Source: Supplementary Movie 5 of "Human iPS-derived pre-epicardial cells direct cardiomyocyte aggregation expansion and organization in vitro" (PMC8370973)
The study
The authors differentiate human induced pluripotent stem cells (BJ-RiPS line) into pre-epicardial cells (PECs) and into heart muscle cells (cardiomyocytes), culture the two together, and test what each does to the other.

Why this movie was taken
It belongs to the experiments with ventricular-like cardiomyocytes, made by blocking retinoid signalling with BMS-189453 during differentiation. By the protocol, day 25-30 cardiomyocytes and day 7 PECs were seeded together, 250,000 of each per well of a 24-well plate, and kept for up to 6 days; the text cites the movie for day 6. Single panel, greyscale, apparently transmitted light; no fluorescent colour is visible, so the two cell types are not told apart by a marker. No electrical pacing is mentioned for this movie. No clock or scale bar is shown; frame interval and magnification are not given. The file has 140 frames but only about 28 distinct ones, so many are repeats.

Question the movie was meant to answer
How are the cells arranged in this co-culture, and is there any movement, where, and with what timing between regions?

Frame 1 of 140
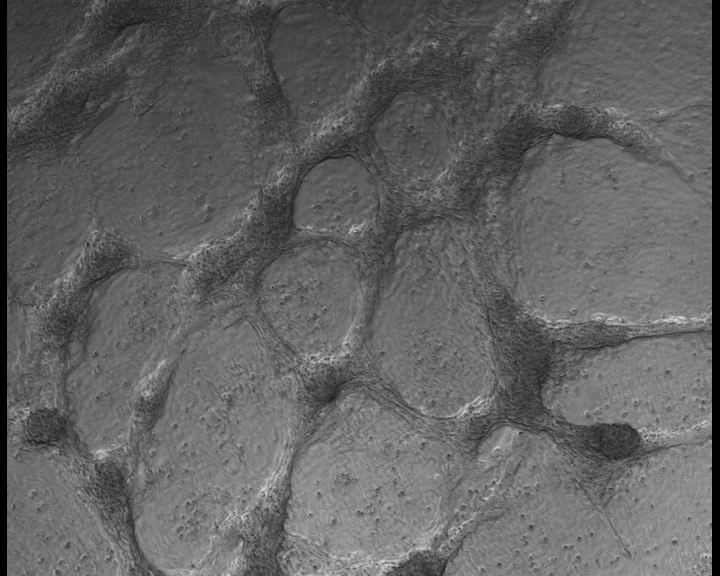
Human iPS-derived ventricular-like cardiomyocytes and pre-epicardial cells, seeded in equal numbers and co-cultured for about six days, have organised into a branching network. Thick, many-layered cords meet at broad nodes and enclose rounded areas that are either bare substrate or covered by a very thin cell sheet. The smooth, inward-curving cord edges and the fine strands drawn out between nodes suggest tissue under tension, probably from cells pulling on their neighbours and compacting. A few dense, rounded knobs along the cords look like tighter aggregates. Contrast here comes from thickness and refraction, so the frame cannot say which cells are which; cardiomyocytes are probably concentrated in the cords, with pre-epicardial cells among or around them.

In such cultures, immature cardiomyocytes usually fire spontaneously: each action potential raises cytosolic calcium, sarcomeres shorten, and current passes to neighbours through gap junctions. Epicardial cells are not expected to beat, but may supply matrix, paracrine signals and mechanical connection. The movie therefore tests whether this network contracts without reported pacing, and whether separate cords move together, in sequence or independently. Continuous cords offer a possible path for conduction, but physical continuity does not prove electrical coupling. One still frame cannot show whether the tissue is relaxed or shortened, so this is only a positional reference.

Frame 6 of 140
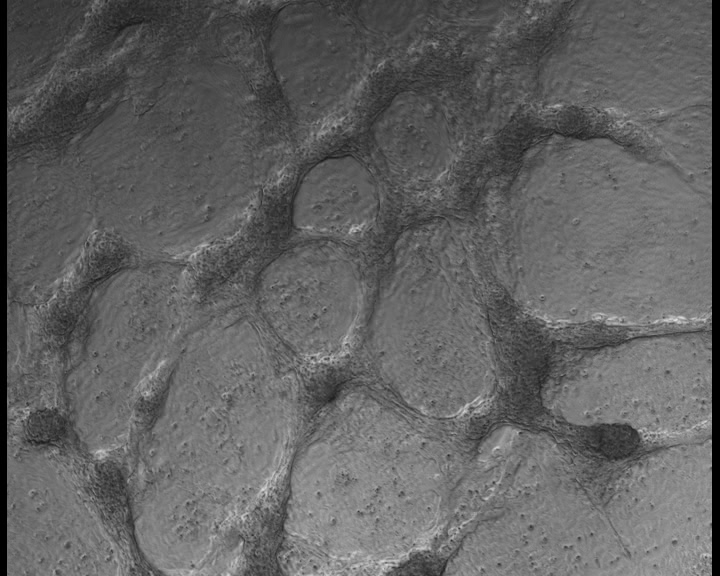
The network shows no visible contraction over this interval. The broad node, the cords leaving it and the dense knob beside it keep their positions and outlines, and so do the particles on the neighbouring thin areas. The cardiomyocytes are therefore probably between beats. In cardiomyocytes generally, calcium has by then been pumped back into the sarcoplasmic reticulum or out of the cell, and the sarcomeres have relaxed until the next action potential. The curved cord edges persist without any visible shortening, which fits a standing tension borne by cell-cell junctions, non-muscle actomyosin and matrix rather than by a beat.

This does not show that the tissue is quiescent. With so many repeated frames, this step may span only about one distinct image, and the real interval is unknown. Two matching positions also cannot exclude a steady, partly shortened state, so relaxation remains an inference until the cords are seen to move and return.

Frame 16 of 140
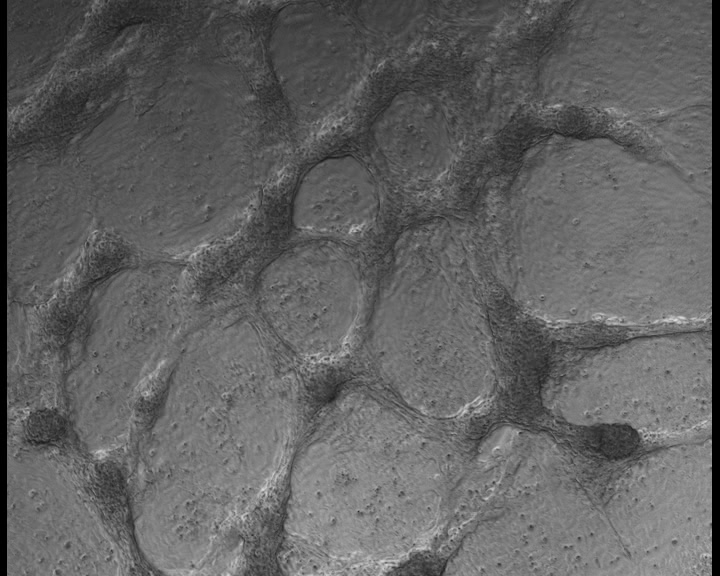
The co-culture still shows no contraction that can be separated from frame-to-frame flicker, so the cardiomyocytes in these cords are probably still between beats. The small central node would be a sensitive place to detect shortening because several cords pull on it from different directions, yet it stays in register with the particles on the thin areas around it. The fine strands running from it toward the larger node neither slacken nor tighten visibly, and the rounded openings keep their outlines.

An unchanged node could also mean that opposing cords hold it in balance, but the unchanged openings and dense knobs elsewhere make a hidden, network-wide beat less likely. With the repeated frames, this interval probably adds only about two distinct images. It therefore extends the resting reference slightly, without giving a beat rate or showing whether the regions are electrically coupled.

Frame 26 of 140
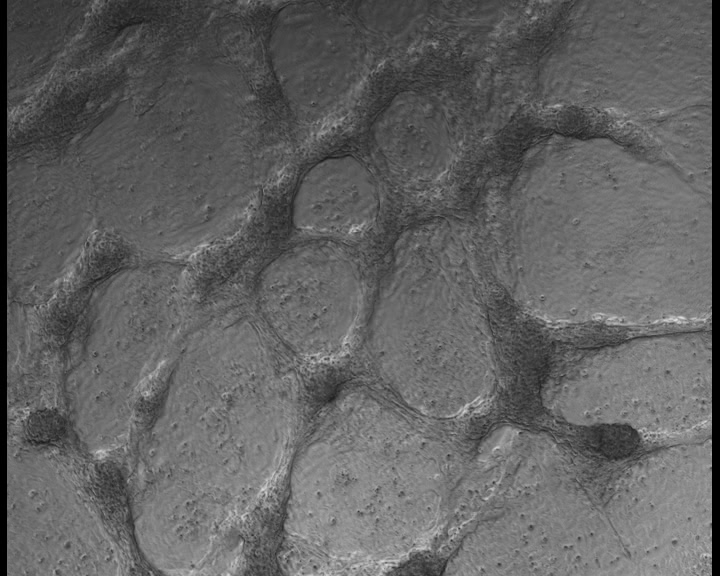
The network still shows no resolvable contraction, so the cardiomyocytes in these cords have probably not yet fired a beat that moves the tissue. The broad node beside the dense knob is the most informative place here, because a twitch in its cells should pull in the long cord leaving it, shift the knob, or narrow the bay between them. All three keep their outlines relative to particles on the neighbouring thin areas, and any difference is no larger than the flicker between images.

The knob's stillness also means that no twitch from elsewhere is visibly tugging on it through the cords. A weak calcium transient, or shortening balanced by stiff matrix and opposing cords, could still go unseen, and a brief beat could fall between the few distinct images. The pause therefore fits a slow or intermittent spontaneous rhythm, but it cannot yet distinguish that from a non-beating network.

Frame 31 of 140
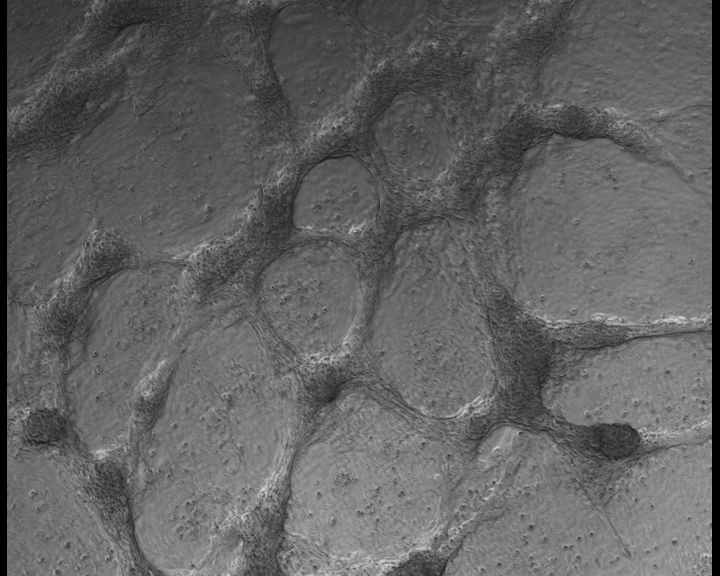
The network remains mechanically still over this interval, so the cardiomyocytes are probably still between visible beats. The slender, spindle-shaped cord lying between two of the open areas adds a useful test. It is joined to the larger cords only by thin tapering ends, so it should be easily stretched or shifted if its own cells shortened or if the neighbouring cords pulled on it. Its body and tips instead stay in register with the particles on either side, and the dense knob and thick cord beside it hold their outlines too.

This extends the quiet period to a less reinforced part of the network, where stiff opposing cords are a weaker explanation for the lack of movement. It still does not separate a long pause between spontaneous beats from tissue that does not beat, because this step probably adds only one distinct image.

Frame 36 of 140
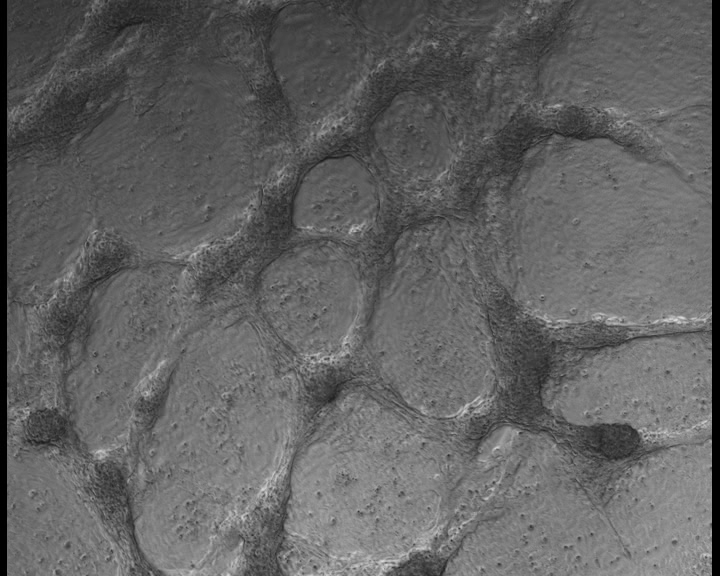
The cardiomyocytes still produce no visible shortening, so the network is probably still mechanically at rest. The thin strand bridging the gap between the rounded cord end and the neighbouring thick cord adds a test of timing between regions. If either side contracted before the other, the strand should be pulled toward that side or bow, but its length and curve are unchanged. The spindle-shaped cord and dense knob nearby also keep their places relative to the surrounding particles.

The strand's steady shape fits a sustained load borne by junctions, non-muscle actomyosin or matrix, though its cell type is unknown. Stillness on both sides cannot be read as synchrony, because coupled and uncoupled tissues look alike when neither is beating. About a quarter of the file has now passed without a resolvable beat, but with an unknown frame interval this gives no rate and does not rule out later beating.

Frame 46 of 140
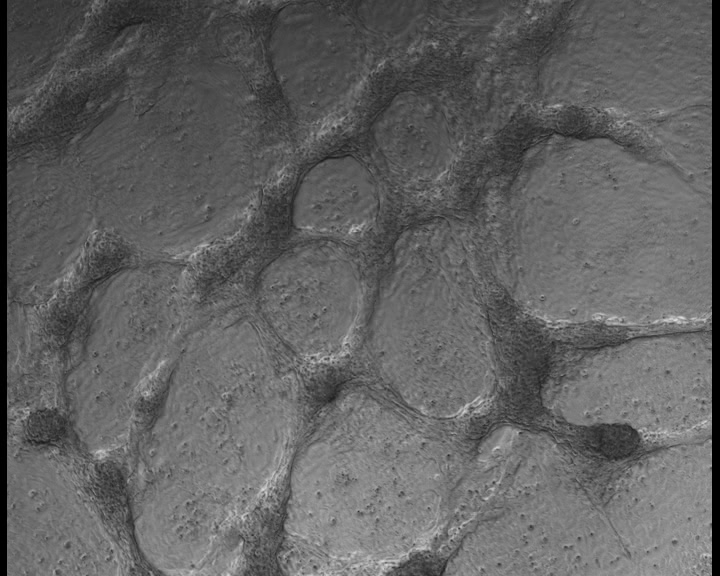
The cardiomyocytes still produce no contraction that can be separated from flicker, so the co-culture is probably still mechanically at rest. The rounded cord end, the strand bridging it to the neighbouring thick cord and the broad cord across the adjoining open area keep their spacing. Particles on the thin area enclosed by these cords also hold their pattern, so there is no sign of a beat pulling on that sheet or its substrate.

The strand's unchanged length extends the earlier test of timing: neither side has visibly pulled ahead of the other. This is shared stillness, not evidence of synchronous beating or electrical coupling. The persistent cord shapes remain consistent with standing tension held by junctions, non-muscle actomyosin and matrix, while the sarcomeres are probably relaxed. With only about two distinct images added, a brief beat could have been missed, and a long pause still cannot be told apart from a non-beating network.

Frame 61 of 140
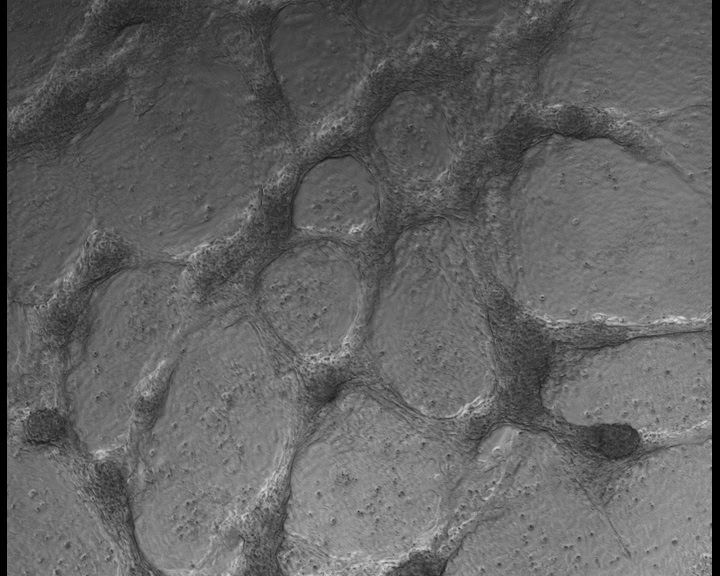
The cardiomyocytes again produce no resolvable contraction, so nearly half the file has passed with the network mechanically still. Beside the broad node, the dense knob is held by its stalk, by strands leading away from the node, and by a thin triangular web that tapers into a fine line across the neighbouring sheet. A twitch in the knob or node should shift the knob or distort this web, yet the attachments and the bay between knob and node keep their shape.

The cords also show no migration or compaction. Such remodelling usually takes minutes to hours, so its absence would fit a short recording, although the interval is unknown. The web's taper suggests a standing pull, probably from non-muscle actomyosin and matrix, which needs no beating. With about three distinct images added, a long pause, a missed brief beat, shortening too small to resolve and non-beating tissue all remain possible; regional timing cannot yet be judged.

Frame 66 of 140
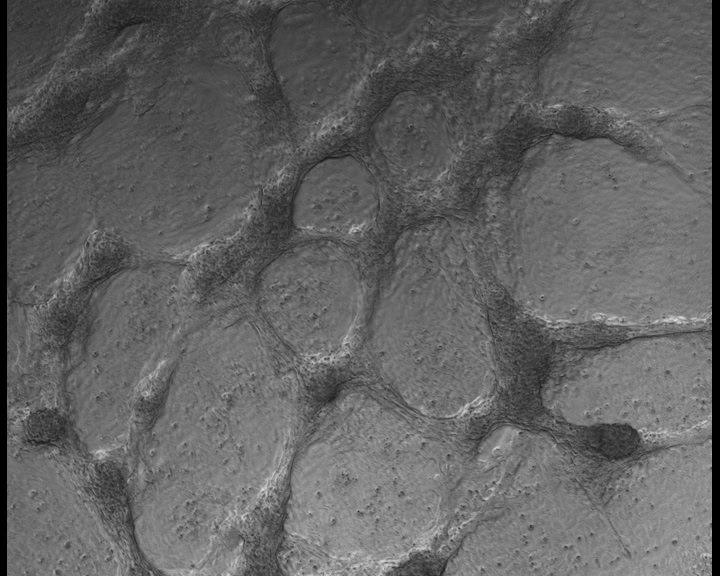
The cardiomyocytes show no resolvable shortening over this interval, so the network is still mechanically quiet. The dense knob on the side cord, the spindle-shaped cord and the strand joining the rounded cord end to the thick cord all stay in register with particles on the thin areas between them. These structures would be pulled by different parts of the network, so there is no sign of a local twitch in one cord or of a pull passed on from another.

This step probably adds only one distinct image, so it lengthens the resting reference rather than changing the interpretation. The cells are probably between spontaneous beats, with cord shape held by standing tension, but tissue that does not beat, or a brief beat missed between images, would look the same. The order of contraction between regions still cannot be judged.

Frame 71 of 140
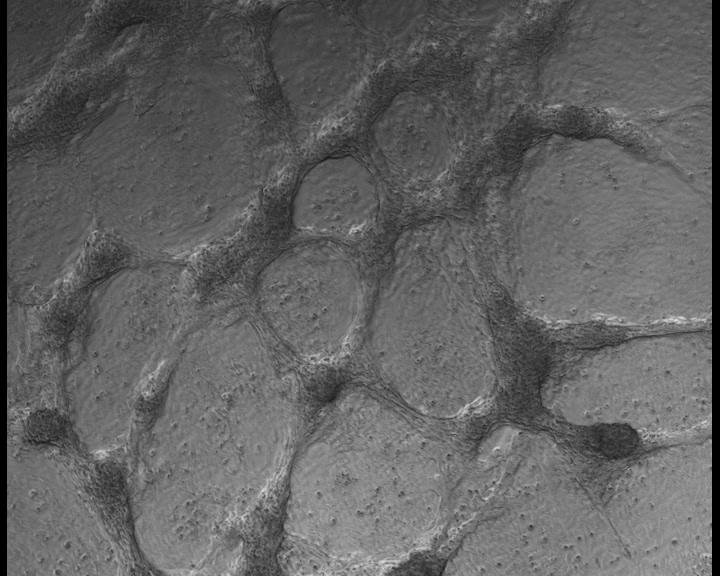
The cardiomyocytes now contract, and they do so across the whole network within a single distinct image. The cords, nodes and knobs have all moved by a small amount, typically a few tenths of a pixel and up to about one, while most particles on the thin sheets stay put. This is therefore active shortening of the thick tissue rather than a shift of the dish or focus. The small central node is carried toward the long cord that leaves it away from the broad node, where a dense part of that cord is bunching up. The broad node shortens along its length, and the dense knob starts to move toward it.

Shortening this fast in thick, continuous cords is what sarcomeres produce after an action potential has raised cytosolic calcium, although no marker reports voltage or calcium here. It settles what the earlier stillness meant: the cells were between beats.

The regions are not equally far along. The long cord from the small node, the spindle-shaped cord and their neighbours have covered roughly four-fifths of their excursion, the broad node about three-fifths, the knob nearly half, and the arched cord and the cords beyond it only about a quarter to two-fifths. All start within the same gap between images, so this suggests a spread or staggered onset shorter than one image interval. Gap-junction conduction would explain it, but differences in load or contraction speed could contribute.

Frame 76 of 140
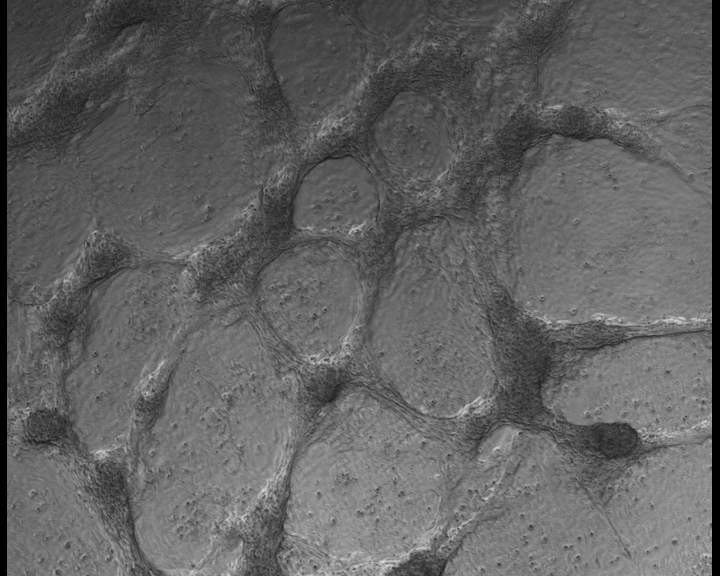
The cardiomyocytes reach, or nearly reach, full shortening throughout the network, so this is the height of one shared contraction rather than a twitch of the knob alone. The dense knob and the broad node draw together by about one per cent of the distance between them, and the triangular web follows the knob. The broad node shortens lengthwise by a similar fraction. The tapering cord draws in toward the broad node and the arched cord tightens toward its crown. Particles on most sheets barely move, although those in the bay beside the knob are tugged slightly, so some of the load reaches the adjoining layer.

The knob and node also darken slightly. Shortening cells that bunch into a thicker mass would block more light, and here the darkening accompanies real displacement. Not every segment shortens: the stretch between the small central node and the dense part of the long cord leaving it lengthens a little, probably because it is thinner and is pulled out by a stronger neighbour.

Movement in every cord and node in view, beginning within one image interval, fits excitation shared through the connected network. The cords nearest the small node have already peaked, whereas the knob, the arched cord and the cords beyond are still finishing. The mean shift is only about half a pixel, which is why the beat is hard to see by eye.

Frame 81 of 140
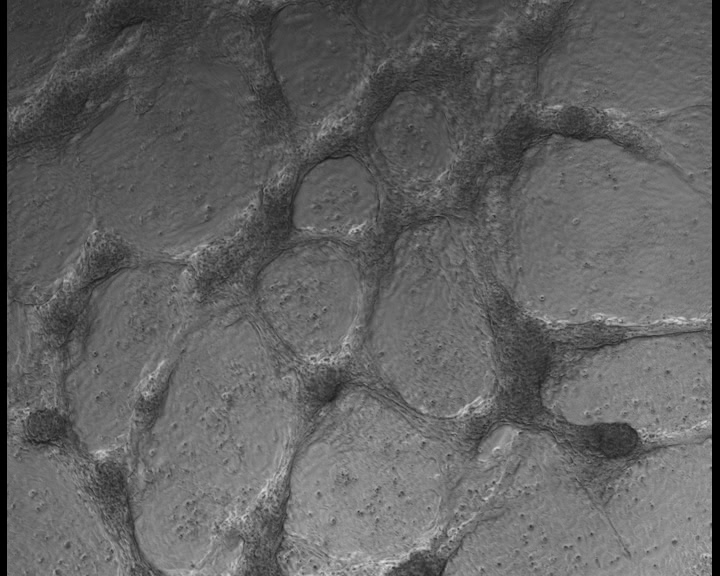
The network is still contracted, but its regions are now in different phases. Around the small central node, the long cord leaving it, the spindle-shaped cord and the rounded cord end, the cardiomyocytes have begun to relax and have given back roughly a tenth to a fifth of their shortening. The arched cord, the cords beyond it and the dense knob are holding or only now reaching their greatest displacement. Averaged over the network, these opposite changes nearly cancel, so tension looks like a plateau.

Regions that shortened first are thus also the first to let go, as expected if each runs a similar cycle of calcium release, cross-bridge activity and calcium removal, started at slightly different times. A late region simply stretched by its neighbours would be a weaker explanation, because local compression of the tissue, and not only its position, follows the same order.

The linking cord is bowed toward the oval opening and remains near its maximum later than the small node at its end. Its fibres are probably being pulled sideways by the broad-node tissue as the small node recovers, so its timing may not be its own. The difference between regions is still less than about one image interval.

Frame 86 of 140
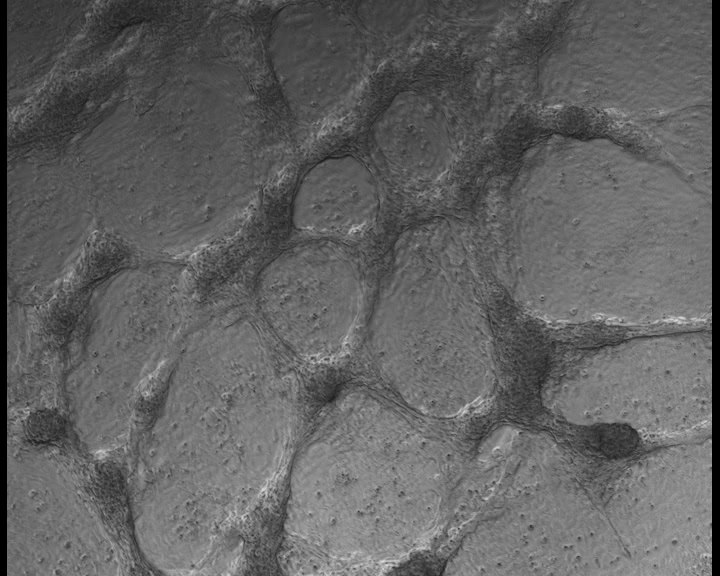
The cardiomyocytes are relaxing across the network, and the tissue has returned a little over two-fifths of the way from its greatest shortening. The knob moves back from the broad node, the node lengthens again, and the small central node recoils from the long cord that had drawn it away. In cardiomyocytes generally, this phase follows calcium reuptake into the sarcoplasmic reticulum and its export from the cell. Cross-bridges then detach, and stretched matrix, junctions and neighbouring cords pull the tissue back.

The regional order persists. The long cord from the small node and the spindle-shaped cord retain only about a third of their peak displacement, the broad node and knob about a half, and the arched cord and the cords beyond it about two-thirds to three-quarters. Because the early group leads in both shortening and relaxation, one brief pull from elsewhere is unlikely to explain the pattern. It fits staggered activation from the spindle-shaped and small-node side toward the arched-cord side. The linking cord also lags, still bowed toward the oval opening.

Point-by-point timing of motion need not copy electrical activation. In sheets of human iPS-derived cardiomyocytes, excitation crossed in one direction while contraction began at several sites and relaxation began near the centre (PMC7511828).

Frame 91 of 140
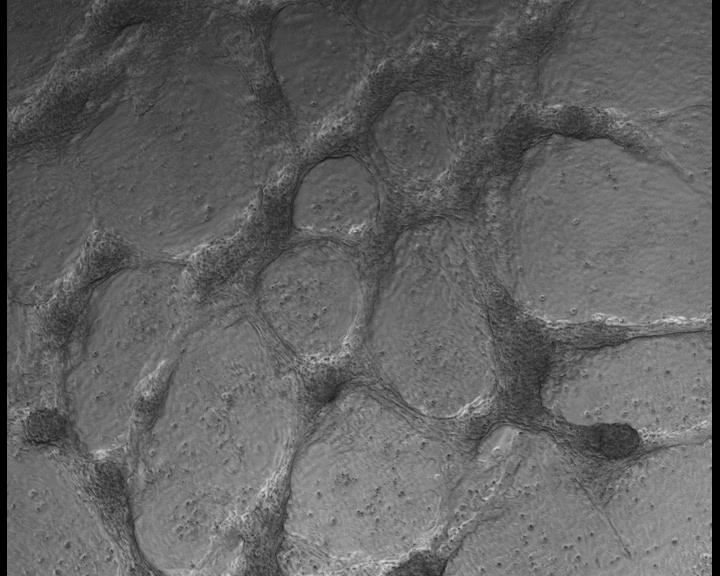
The cardiomyocytes continue to relax, and on average the network keeps only a little over a quarter of its peak shortening. The broad node has largely regained its length, the dense knob has moved most of the way back from it, and the triangular web has followed. Because cords and knobs return along the paths they took, the displacement was elastic shortening and recoil, not migration, compaction or detachment.

Regional differences narrow as the fast return ends. The cords around the small node and the spindle-shaped cord retain about a sixth or less of their excursion in places, while the arched cord and the outer cords beyond it retain about a third. The knob lies between and does not behave like an isolated pacemaking aggregate: its movement began, peaked and is fading with that of its neighbours.

The beat is therefore much slower to finish than to begin. Shortening rose to near its maximum within about two image intervals, whereas relaxation is incomplete after a similar time. Slow calcium removal in immature cardiomyocytes and viscous recoil of matrix-rich cords could both contribute; the frames cannot separate them.

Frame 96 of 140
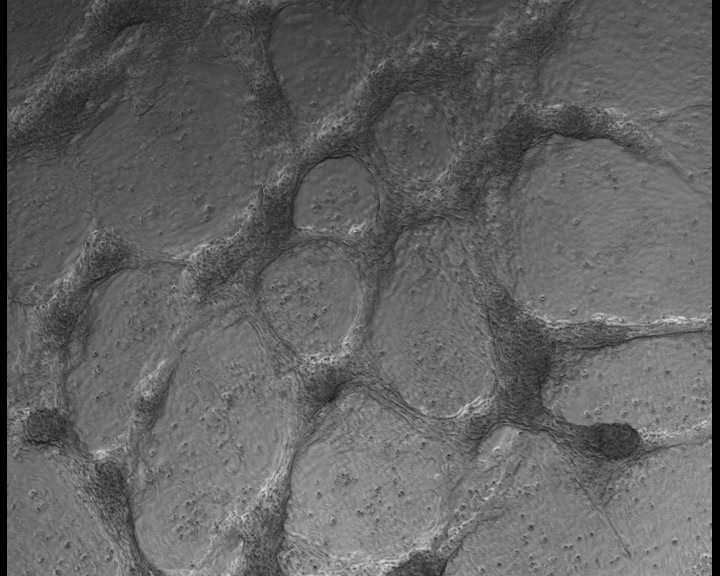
The network is now in the slow part of its relaxation, with a little under a fifth of the peak shortening left. Most cords and nodes have returned close to their earlier positions. The tapering cord that leaves the broad node, which was drawn in toward it at the height of the beat, has nearly recovered its length, and the dense knob is still displaced slightly toward the node.

The change since the last image is much smaller than the steps before it, so relaxation has moved from a fast phase to a slow one. In sheets of human iPS-derived cardiomyocytes, a similar two-part return was linked to calcium uptake by the sarcoplasmic pump in the fast phase and possibly to export by sodium-calcium exchange in the slow phase (PMC7511828). Viscoelastic recoil of the cords and matrix could give the same tail here, and the movie does not report calcium.

The spindle-shaped cord has almost finished, while the arched cord and outer cords retain more. No second contraction has started anywhere.

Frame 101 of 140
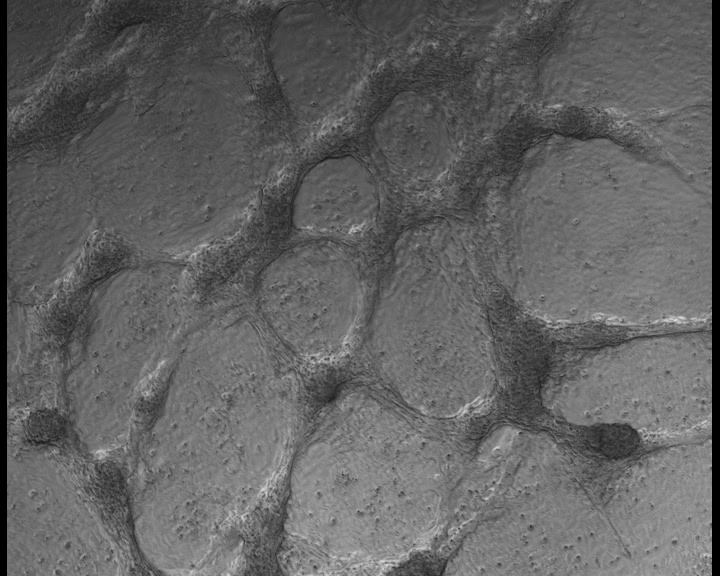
The cardiomyocytes keep relaxing slowly, and the tissue holds about fifteen per cent of its peak shortening. This residue is a few hundredths to about two-tenths of a pixel, too small to see by eye but consistent across many cords and in the same directions as the beat.

The arched cord over the large open area is among the last to recover. Its crown and weaker tail had been drawn closer together by a little under one per cent, and most of that has been given back while the particles on the sheet below hold their places. Its late recovery follows its late shortening, so the arch probably responds to the same event with a delay rather than to a separate beat.

The cords end up close to the shapes they had before contracting. Their smooth, inward-curving edges are therefore the resting form of the tissue and probably reflect standing tension from non-muscle actomyosin and matrix, with sarcomere shortening added briefly on top. No region starts a second contraction over this step.

